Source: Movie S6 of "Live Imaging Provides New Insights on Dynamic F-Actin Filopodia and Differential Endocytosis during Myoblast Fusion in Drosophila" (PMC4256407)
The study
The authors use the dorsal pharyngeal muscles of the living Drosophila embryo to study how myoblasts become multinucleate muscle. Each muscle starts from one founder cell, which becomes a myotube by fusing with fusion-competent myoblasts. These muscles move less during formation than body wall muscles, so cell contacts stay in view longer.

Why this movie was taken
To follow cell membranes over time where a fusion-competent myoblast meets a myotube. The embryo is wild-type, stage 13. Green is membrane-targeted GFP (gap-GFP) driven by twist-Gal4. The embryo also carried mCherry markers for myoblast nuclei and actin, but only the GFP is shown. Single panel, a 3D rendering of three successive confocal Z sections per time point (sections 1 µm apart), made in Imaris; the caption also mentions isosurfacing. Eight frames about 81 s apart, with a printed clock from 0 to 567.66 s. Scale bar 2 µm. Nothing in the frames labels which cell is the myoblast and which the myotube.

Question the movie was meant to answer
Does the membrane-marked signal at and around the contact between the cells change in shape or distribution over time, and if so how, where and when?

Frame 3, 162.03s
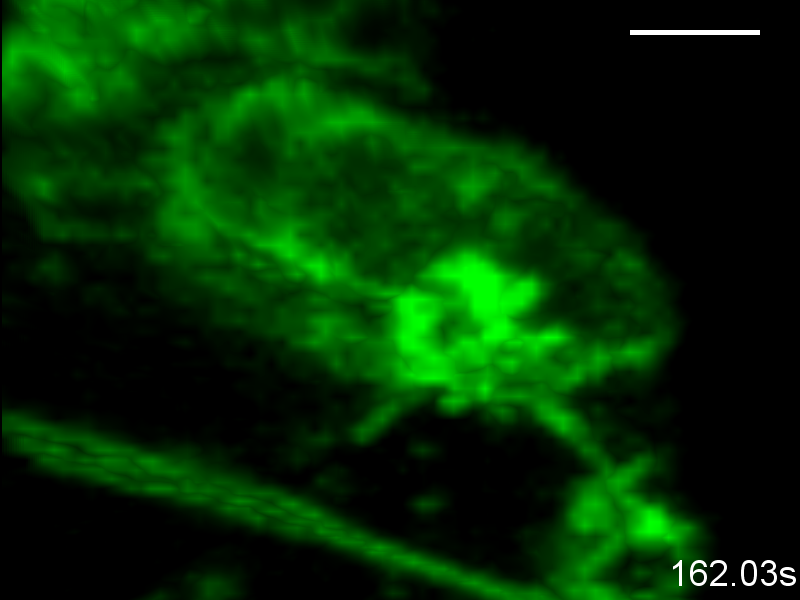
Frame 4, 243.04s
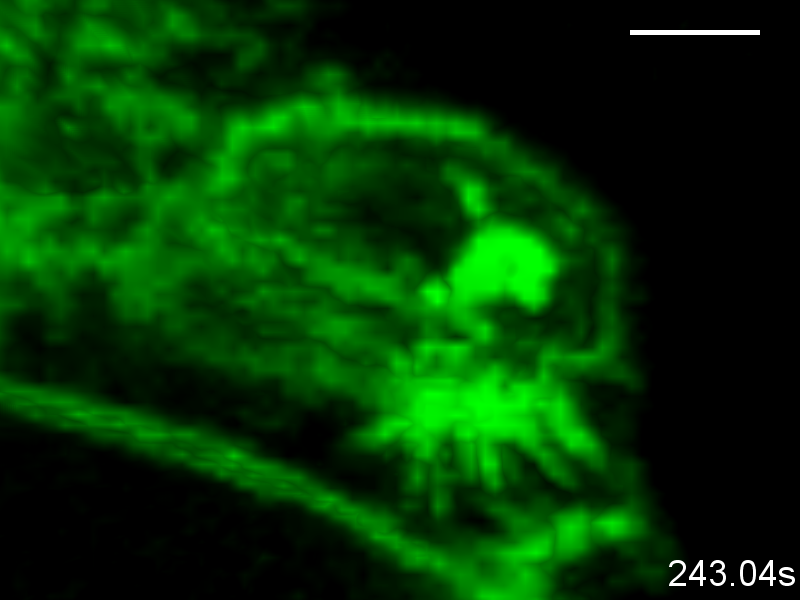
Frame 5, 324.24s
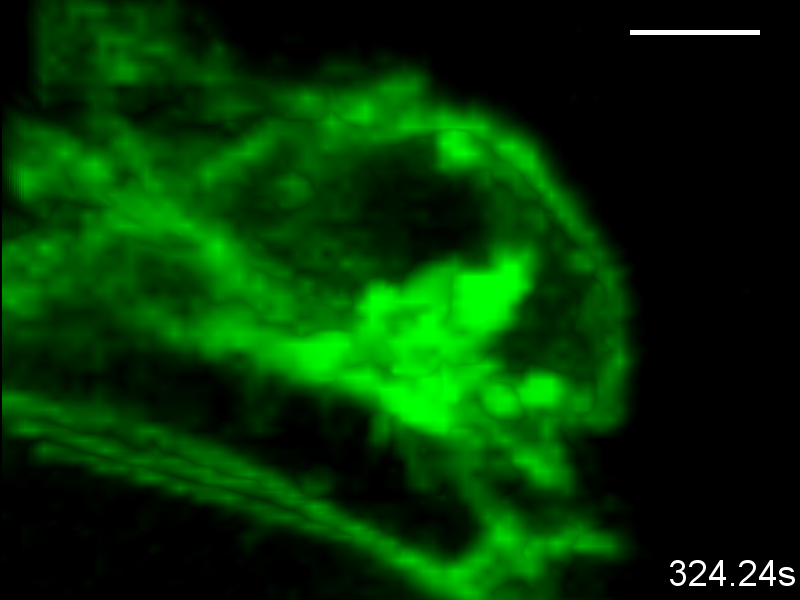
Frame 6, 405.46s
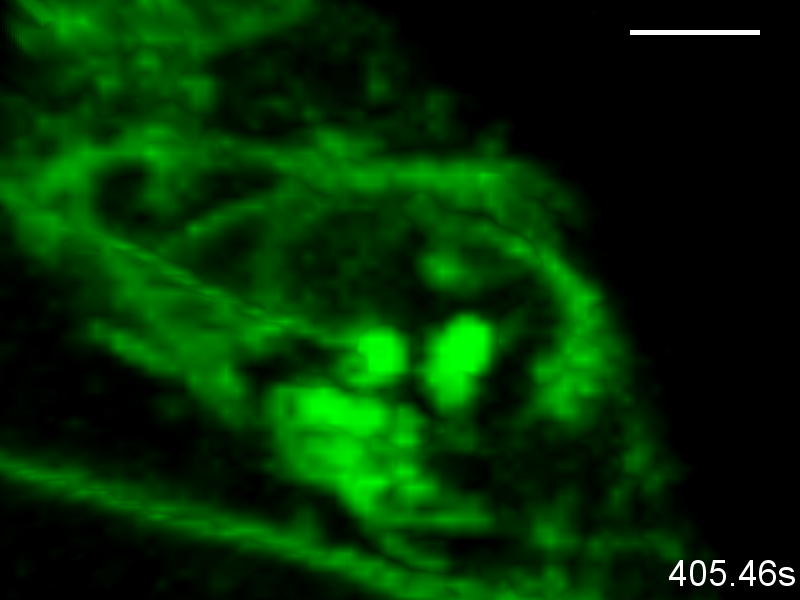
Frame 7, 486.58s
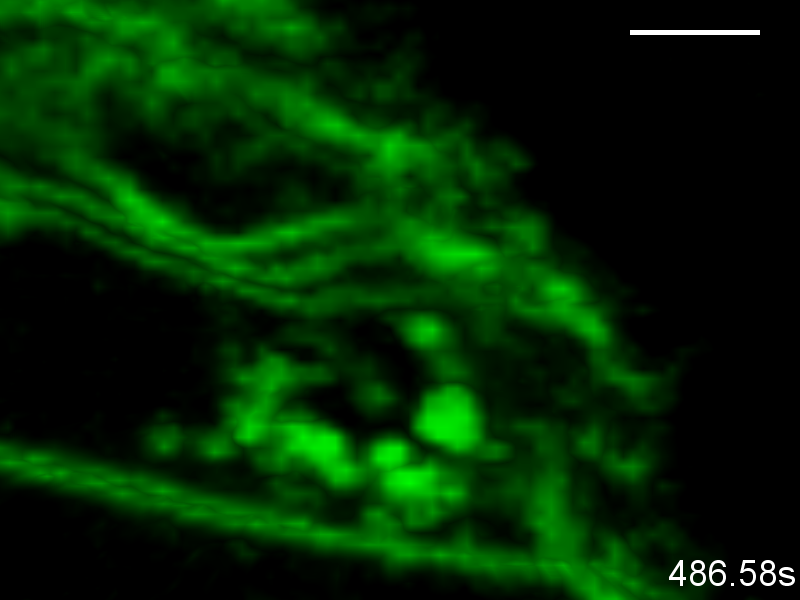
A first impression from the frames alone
Large membrane bodies form inside the upper cell before the partition visibly opens. Frames: at 243 s a compact mass about 1.6 µm across lies within the upper cell's outline, apart from the finger patch, and at 324 s two bodies about 0.5 µm wide sit beside the complex, while the edge is still dense. Separate bodies are again inside the outline at 405 s. Inference: some late bodies called debris after fusion may begin as membrane infolded or internalised before fusion, and on the probable myoblast's side rather than in the myotube. This could balance membrane pushed out in fingers or clear adhesion proteins from the contact. A deep fold from the contact cut by the slab is the main alternative.

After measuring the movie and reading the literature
Membrane clump behind myoblast contact before visible fusion
In one filmed fusion of two fruit-fly muscle cells, a bright clump of membrane marker sat inside the incoming cell, behind the contact, in the minutes before the cells visibly merged, but whether it was inside the cell or a fold of its surface could not be told.

The tests needed to call this membrane internalised (surface access, endosome markers, partner-specific labels, a mixing reporter, full stacks) cannot be run here, and the one other live movie does not repeat it. What remains is one event.

A fusion-competent myoblast pushes fingers into a myotube before the two merge. The first reader saw large membrane bodies inside the myoblast before the partition opened and suggested early uptake.

A bright mass is really there. At 243 s it measures 1.6 by 1.1 µm inside the upper cell's outline. It also appears in the authors' single section, so rendering or a cell above or below is unlikely. That the upper cell is the myoblast is inferred from the paper's account of this event.

The description needs correcting. The mass is already present at 162 s, joined to the contact at grey 190, and at 324 s it is joined at 207, with the two small bodies joined at 179. At 243 s attachment is unclear: the brightest path to the fingers is 137, but paths to unrelated edges reach 114-120 and a straight profile dips to 70. At 405 s one body is well separated (88) and the other is not (129), and the right part of the partition has opened (36, against at least 82 and 97 earlier). So free bodies before opening are not shown; a mass behind the contact is, in 3 of 3 frames.

The red channel, left out of the movie, helps. In Fig. 2A green rings red signal at 162 s; at 243 s weak red lies between upper lobes and fingers. If that red is actin, the mass caps the myoblast side of the actin focus. I infer a folded contact surface (50%) or intracellular membrane (40%). Secretory vesicles would fit as well as endocytosed membrane; small vesicles at the contact are known. The weaker red at 243 s warns that fusion may already have begun, since foci disappear just before it.

In S7, membrane lies on the myotube side of actin in 14 of 14 early frames, against a channel shift near 0.1 px; it lies on the other side in 6 of 6 later frames, where a neighbouring border confuses the measure.

The paper shows the mass in Fig. 2A, describes contact signal as convoluted protrusions, and assigns discrete puncta to the myotube once membrane is discontinuous. Its endocytosis evidence is from fixed tissue after fusion. Fig. S2 was unavailable.

Verdict: mass real in one event; internal, pre-fusion origin unproven.

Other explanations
1. Intracellular membrane in the myoblast (vesicles, Golgi or endosome; endocytic or secretory), about 40%. For: lobes inside the outline in a single section at 243 s, dip to 70. Against: joined at 162 and 324 s; no open/closed or endosome marker; not seen in S7. 
2. Mass in a cell above or below, about 7%. Against: in the single 2.0 µm section it lies inside the same outline. 
3. Rendering or saturation artefact, about 3%. Against: present in the figure section. Clipping does exaggerate compactness. 
Separate question, timing: fusion may have begun by 243 s, about 30%. For: red signal at the focus is strong at 162 s and weak at 243 s, in different cells of one event; the paper says foci disappear just before fusion; a small pore would be invisible. Against: the lower-right edge is a line at 243 and 324 s. 
Link to late debris: not trackable at 81 s steps; similar position only.

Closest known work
Nearest: PMC4256407 (source, opened). Same event; late gap-GFP puncta and Sns endocytosis. It places discrete puncta in the myotube from the moment of membrane discontinuity. Left as new: only that a micrometre-sized mass on the myoblast side, visible in Fig. 2A, precedes visible opening in 1 event. 
PMC8834112 (opened, passages): about 50 paired electron-dense vesicles at the contact before fusion, function unknown. Same: membrane carriers at the contact. Differs: small, seen by electron microscopy. It cites Kim 2007 on prefusion vesicles, which I did not open. 
PMC10810563 (opened, passages): Schizo lowers N-cadherin in myoblast fusion; Graf-1-dependent endocytosis is not a major route. Same: clearing adhesion. Differs: no live membrane bodies. 
PMC4546610 (opened, passages): live actin focus and formin; no membrane mass in those passages. 
PMC5047678: abstract only. PMC2995175: not in the open collection.

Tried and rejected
Start at 243 s: rejected, the lobe is present at 162 s. Free bodies at 324 s: rejected, joined at 179. A clear neck at 243 s: not established, since unrelated paths reach 114-120. Both 405 s bodies free: only the right one. Cytoplasmic haze as a mixing test: uninformative, membrane-bound marker and variable haze. Brightness as membrane amount: rejected because of clipping. Repeat in S7: not found. Fixed-embryo movies: not opened, other markers and no time axis.

